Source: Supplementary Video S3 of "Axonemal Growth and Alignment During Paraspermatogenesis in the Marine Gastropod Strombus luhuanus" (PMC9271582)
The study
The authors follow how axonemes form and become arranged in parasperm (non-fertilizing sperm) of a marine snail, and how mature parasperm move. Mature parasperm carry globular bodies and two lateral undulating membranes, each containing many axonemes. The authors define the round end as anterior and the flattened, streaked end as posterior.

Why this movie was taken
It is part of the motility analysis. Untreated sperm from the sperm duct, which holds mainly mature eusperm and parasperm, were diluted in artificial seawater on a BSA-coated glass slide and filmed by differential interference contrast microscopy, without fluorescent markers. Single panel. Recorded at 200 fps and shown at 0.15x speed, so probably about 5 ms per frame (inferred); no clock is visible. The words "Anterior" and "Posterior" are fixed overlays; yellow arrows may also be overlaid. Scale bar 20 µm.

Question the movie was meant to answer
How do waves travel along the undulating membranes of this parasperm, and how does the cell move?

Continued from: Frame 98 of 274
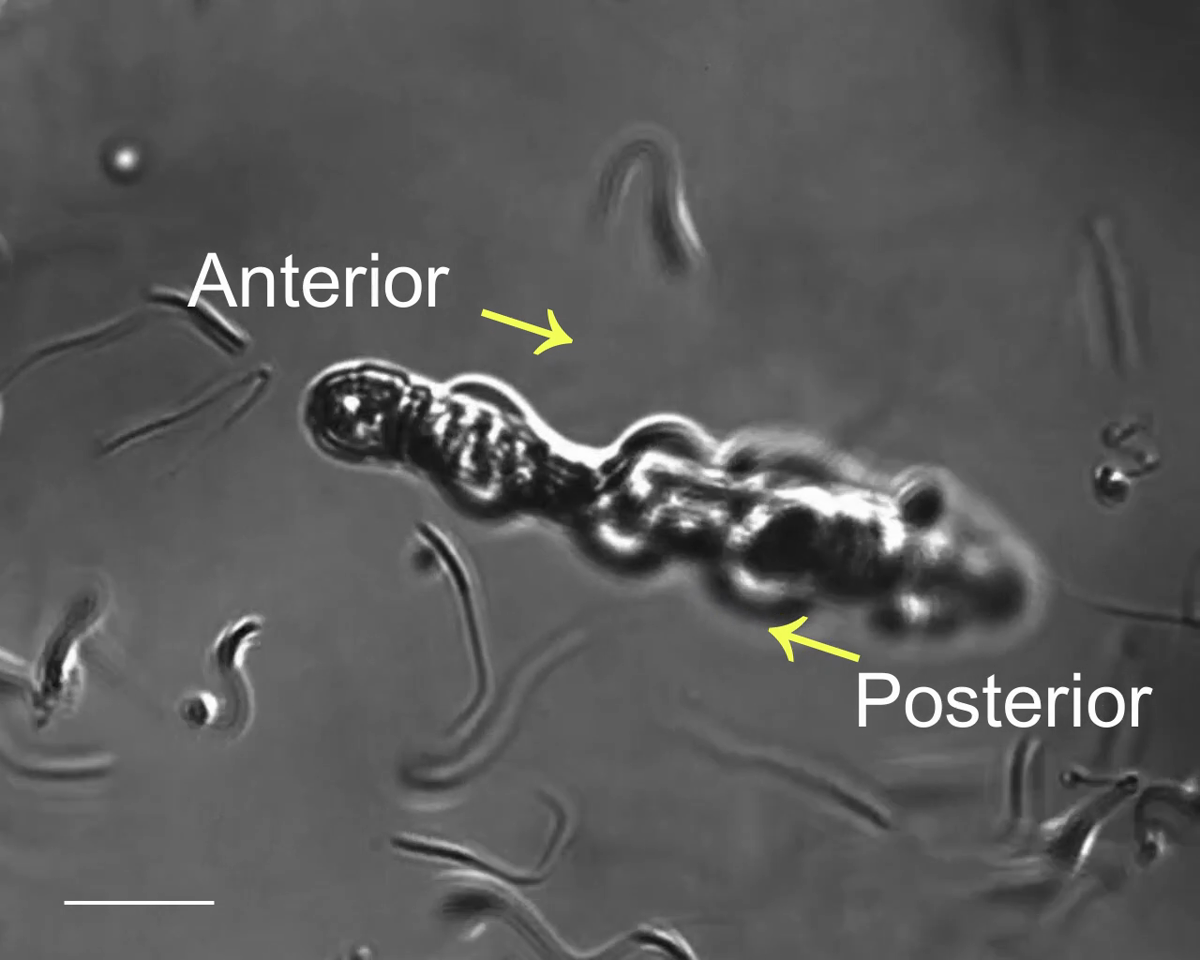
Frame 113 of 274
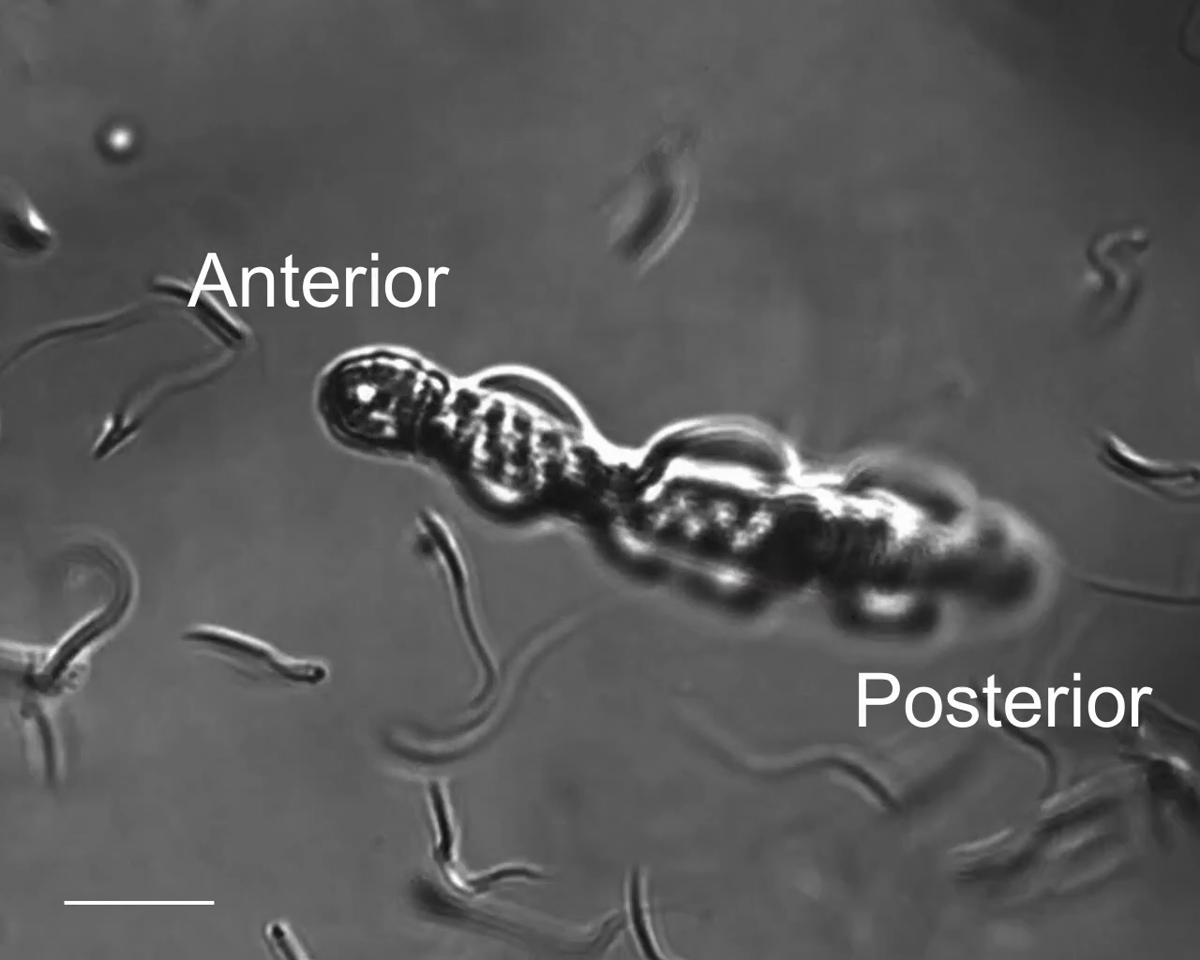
The parasperm's fast posterior waves now visibly collide with the slow anterior one. Each forward-running bend reaches the second arch, merges into it as one broad, double-edged arch, then subsides so that the narrower arch stands alone until the next arrives. No fast bend appears beyond it, so the waves probably end here because axonemes already bent by the slow wave cannot carry the opposing one. The double edge could instead be two membrane folds overlapping in depth.

The blurred arch I noted earlier behaves like the incoming posterior wave itself. Narrow and broad states each return after about 10–11 frames, so the collision follows the same fast beat of about 18 Hz.

Meanwhile both anterior arches creep back another 2–3 µm relative to the body. The cell's front rocks sideways with the beat and a nearby particle sways with it, probably in fluid stirred by the membranes. The cell gains about 1–2 µm posterior-first, mostly late in the interval, consistent with weak net thrust.

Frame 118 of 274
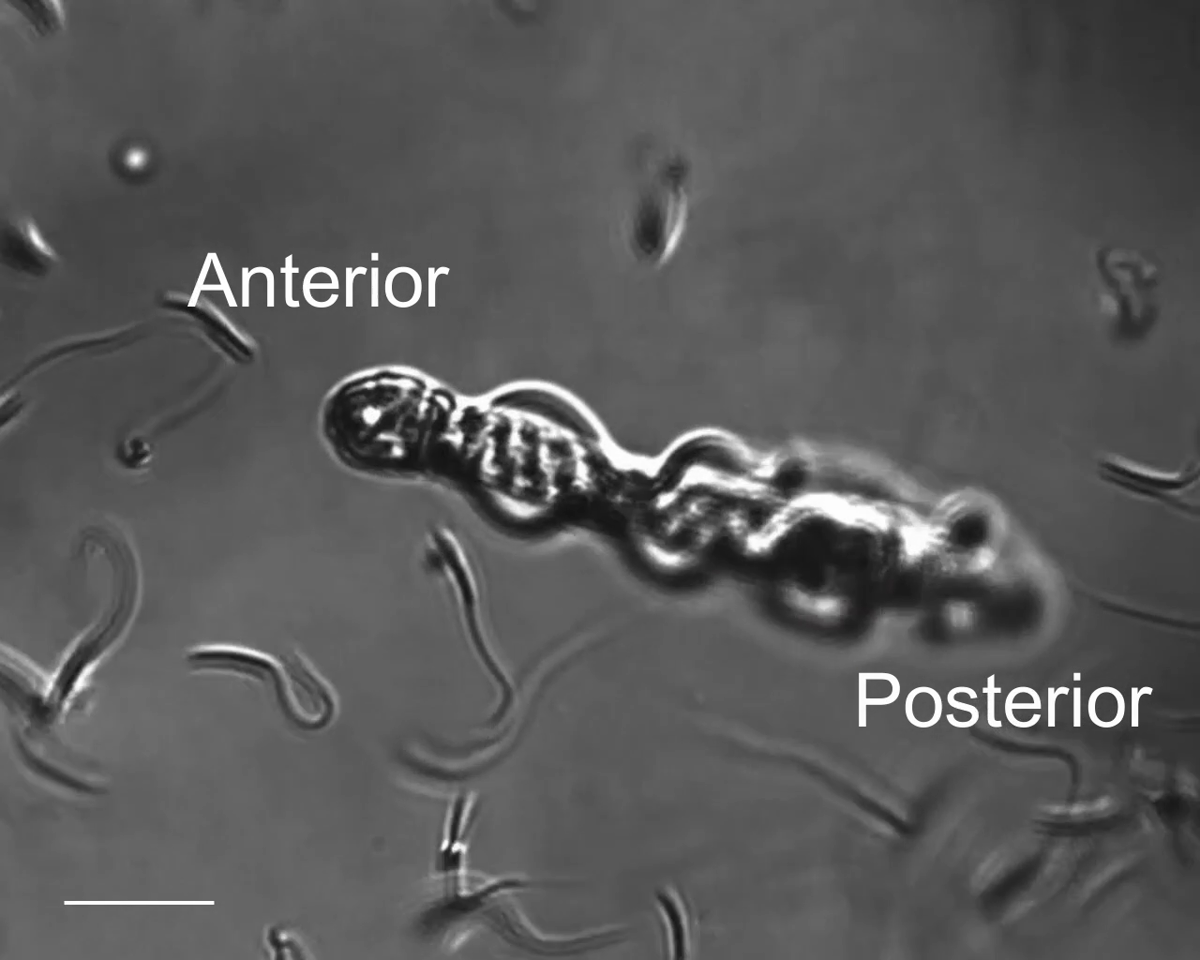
The parasperm completes half a fast beat here, roughly 25 ms, showing how a posterior wave ends against the slow bend. The second arch narrows from about 20 to 13 µm, almost wholly because its posterior edge moves forward while its anterior foot barely shifts. The incoming bend is therefore probably squeezed into the held bend rather than passing through it. The opposite flank does the same, its long double bulge shrinking to one rounded bulge, so the collision engages both membranes at nearly the same phase. Behind it, the next wave advances but lowers and blurs, probably by turning out of focus, and a new bend rises near the posterior tip.

Nearby eusperm are beating too: one curls its straight tail into a hook in this time.

The whole neighbourhood drifts 2–3 µm and the parasperm moves no farther, so it shows no net swimming here; drift may also explain part of the late gain I credited to thrust last time.

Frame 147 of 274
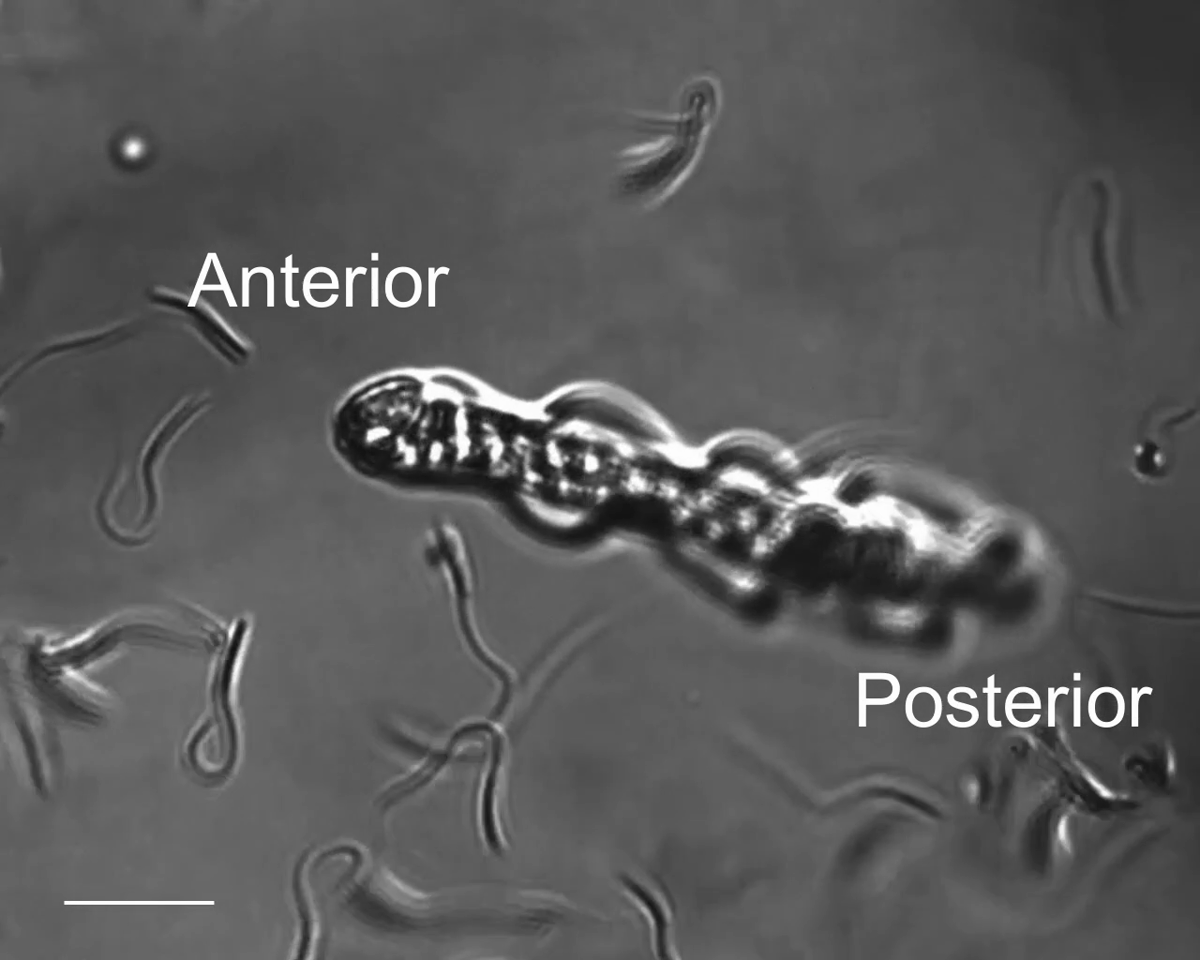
The parasperm's anterior end is launching a new slow bend. The notch behind the rounded end has filled into a low arch, while the next arch has moved about 6–7 µm posteriorly along the body and the second about 4 µm. This favours a repeating backward wave over a held bend. The three crests sit about 20 µm apart and travel at roughly 30–45 µm/s, implying about 2 Hz. The last new anterior bend appeared about 100 frames ago, which fits. The anterior axonemes therefore seem to make bends as long as the posterior ones but cycle about tenfold more slowly, probably because dynein switching is regulated differently.

The posterior waves complete between two and three cycles, still near 18 Hz, alternately broadening and narrowing the second arch. Their collision stays near mid-body although the slow bends keep arriving, so each slow bend seems to end there as well.

The rounded end advances about 2 µm past neighbouring objects, but the blurred posterior end does not, so bending or tilt may explain this shift better than swimming.

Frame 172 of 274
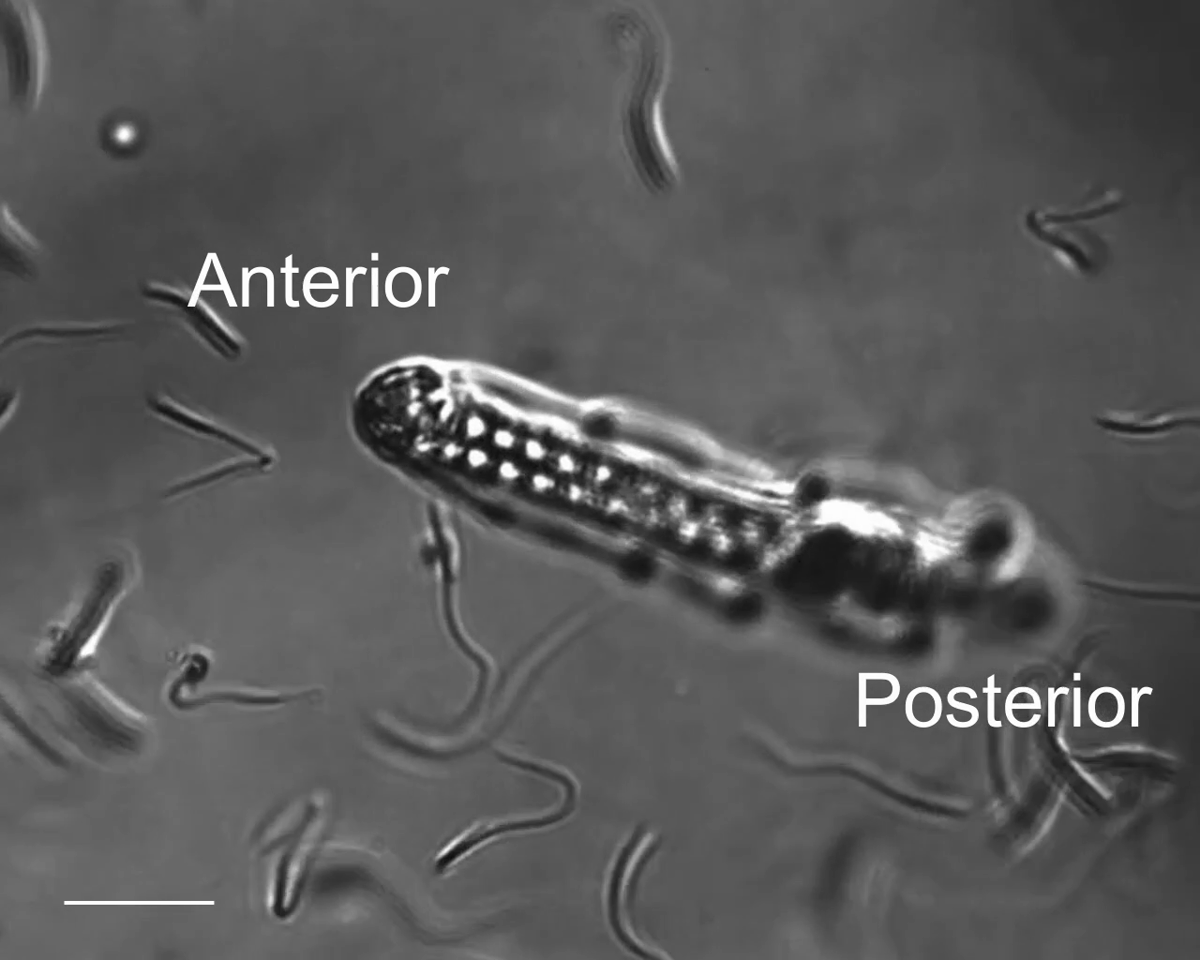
The parasperm is probably rolling about its long axis while its two wave systems keep running. The arches on both anterior flanks sink together, and the globular bodies there come into view as two neat rows, with dark knobs where neighbouring arches meet. Turned from edge-on toward face-on, the membranes would hide their height and show their folds this way. Weaker bending by the anterior axonemes could contribute, and this view can't separate the two.

The slow wave has not stopped: the fold behind the foremost arch moves about 3–6 µm posteriorly along the body, depending on which edge is followed, or 25–45 µm/s. The posterior bends repeat about every 11 frames, so their dynein cycle seems unaffected, and they still merge with the second arch at mid-body.

The rounded end advances posterior-first about 3 µm past neighbouring objects, while the blurred posterior end advances perhaps 2 µm. This favours some real swimming, with roll or tilt accounting for the mismatch.

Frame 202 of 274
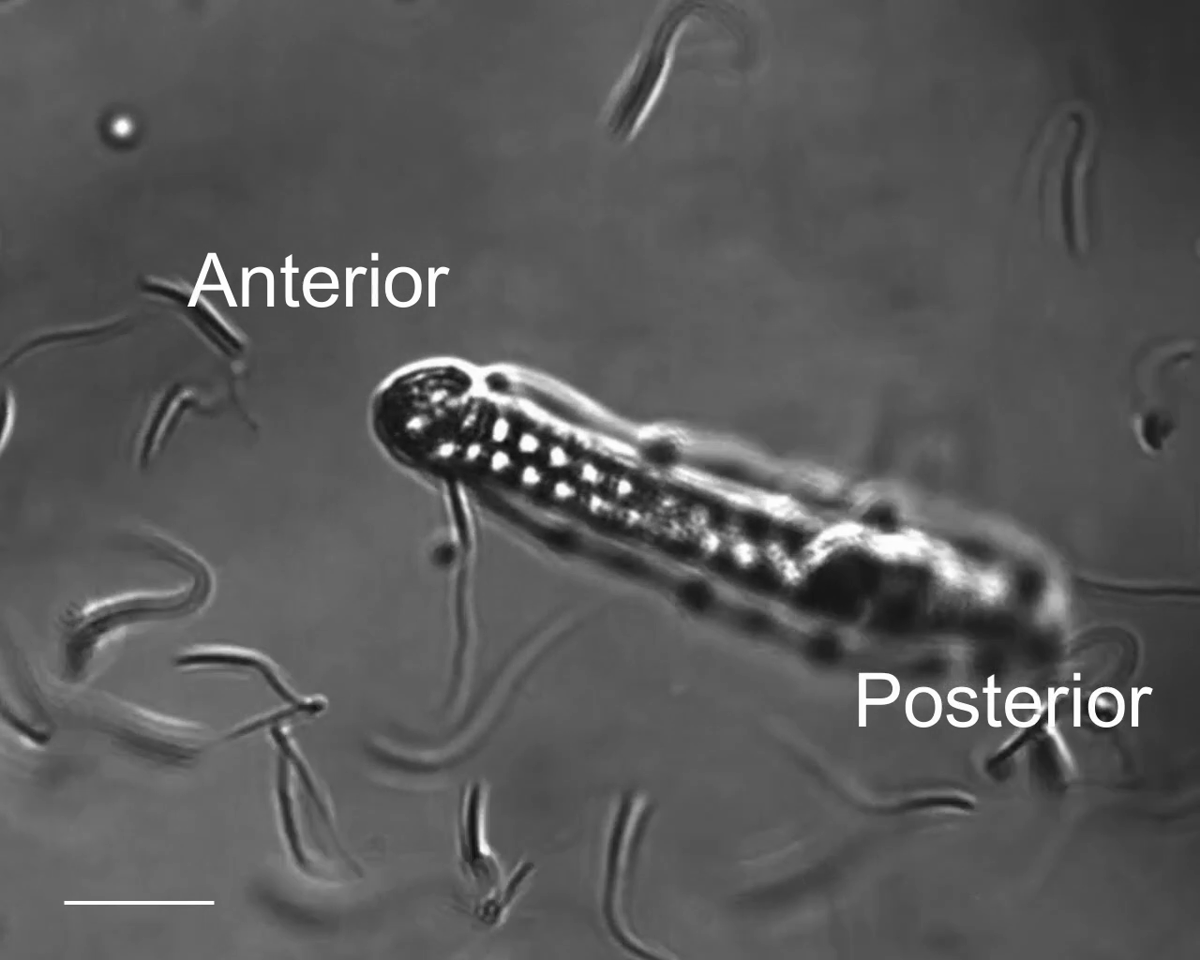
The slow anterior wave is completing another cycle while the cell swims posterior-first. A dark fold now follows the bend launched last time, marking its anterior foot just behind the rounded end. Folds on both flanks run backward nearly together, about 5–6 µm along the body (roughly 35–40 µm/s). Their spacing of about 23 µm again gives nearly 2 Hz.

The posterior membranes keep beating at 18–19 Hz, and their bends still end near mid-body, about 50–55 µm behind the rounded end, so the slow folds do not take membrane from them. The loop at the posterior tip looks smaller, through weaker bending or a change in tilt.

The rounded end, globular bodies and a mid-body notch all advance about 3 µm past nearly stationary neighbours, near 20 µm/s. Shared movement of these landmarks favours swimming over roll or tilt, so the fast waves probably still provide the greater thrust. A eusperm lying beside the cell now touches the anterior flank. The two globular rows stay in view, so any roll has largely paused.

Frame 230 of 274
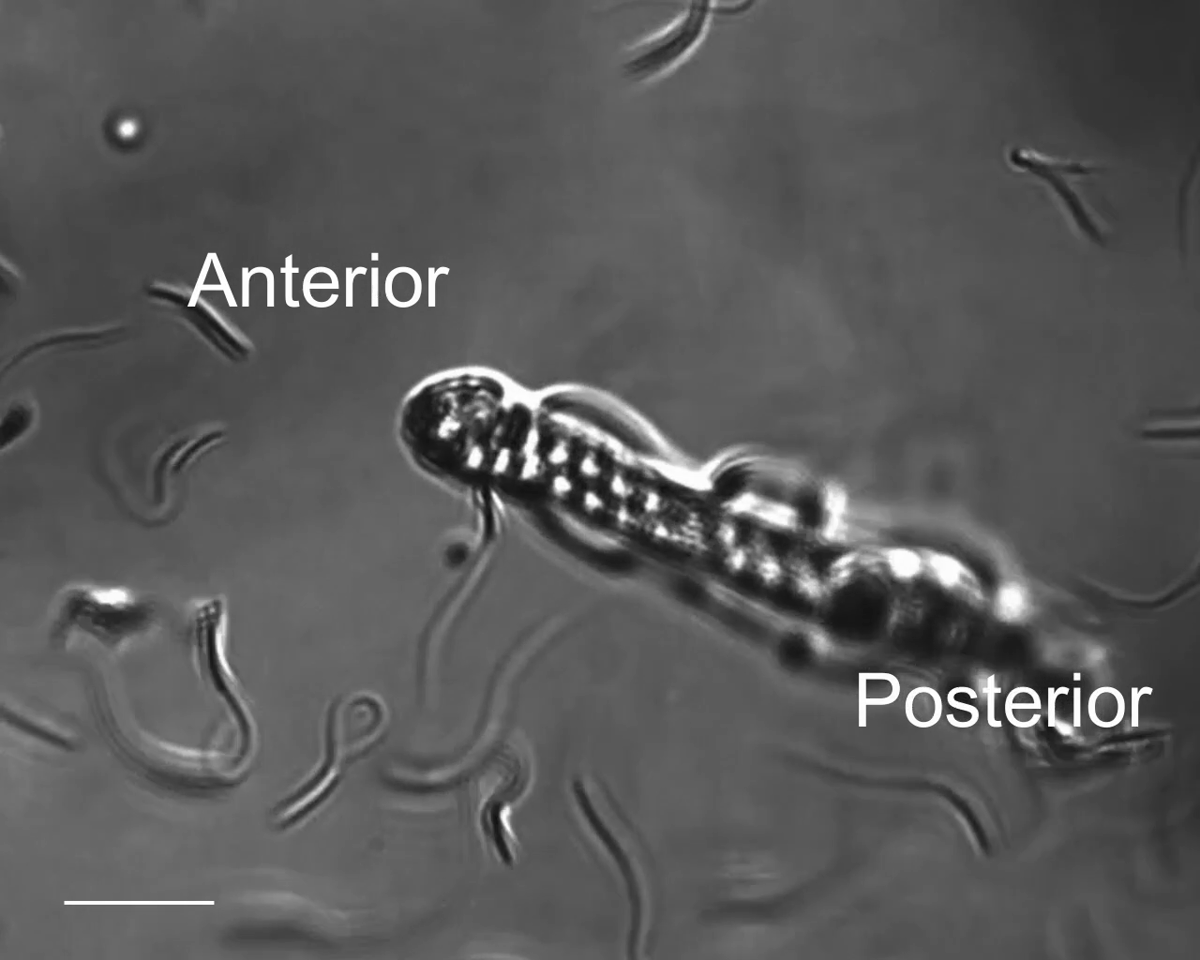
The parasperm's slow anterior bends are standing tall again on one flank as they keep moving backward, so their flattening earlier did not mean the beat was failing. The foremost arch rises well clear of the body, and the fold behind it moves about 5 µm posteriorly along the body, near 35 µm/s. The globular rows look more staggered, so the cell has probably rolled partly back and shows this membrane edge-on; stronger bending remains possible.

The posterior waves still repeat every 10–11 frames, 18–19 Hz, and alternately stretch and squeeze the second arch between about 21 and 13 µm. Its squeezed form now has steep edges, as expected if opposing bends compress one stretch of membrane.

The rounded end and a mid-body notch both advance about 3–3.5 µm past the particle, near 23 µm/s, so posterior-first swimming continues. The strand touching the anterior end moves with it at its near end, so this eusperm is perhaps stuck there and adding drag.

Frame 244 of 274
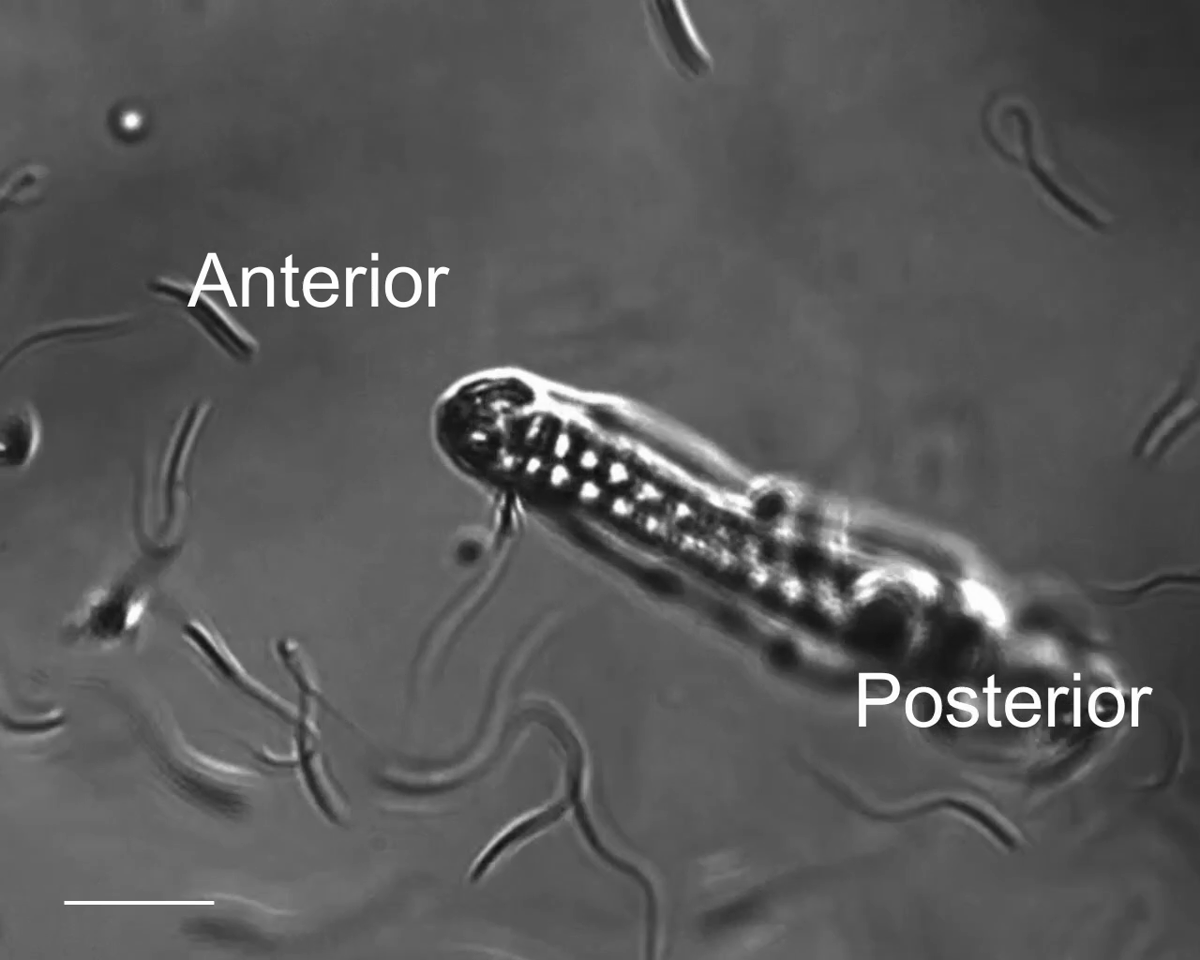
The parasperm is swimming posterior-first faster than before, and its body seems to rock once per fast beat. Its rounded end advances about 3–4 µm past nearby objects in 70 ms, with larger gains as posterior bends press into the second arch. Averaged over two whole beats the speed is about 45 µm/s, so the gain is net progress rather than back-and-forth motion. The strand at the anterior end is dragged at its base while its far part stays put, supporting an attachment.

The second arch is squeezed from about 22 µm to a steep knob under 10 µm wide, then renewed after 10–11 frames. At the squeezed phase, the foremost arch also looks lower and the globular rows clearer. Posterior bending probably twists the whole body slightly, so my earlier readings of sustained roll may partly reflect different beat phases.

The slow wave continues: the notch between the two anterior arches moves about 2 µm posteriorly along the body, roughly 20–40 µm/s.

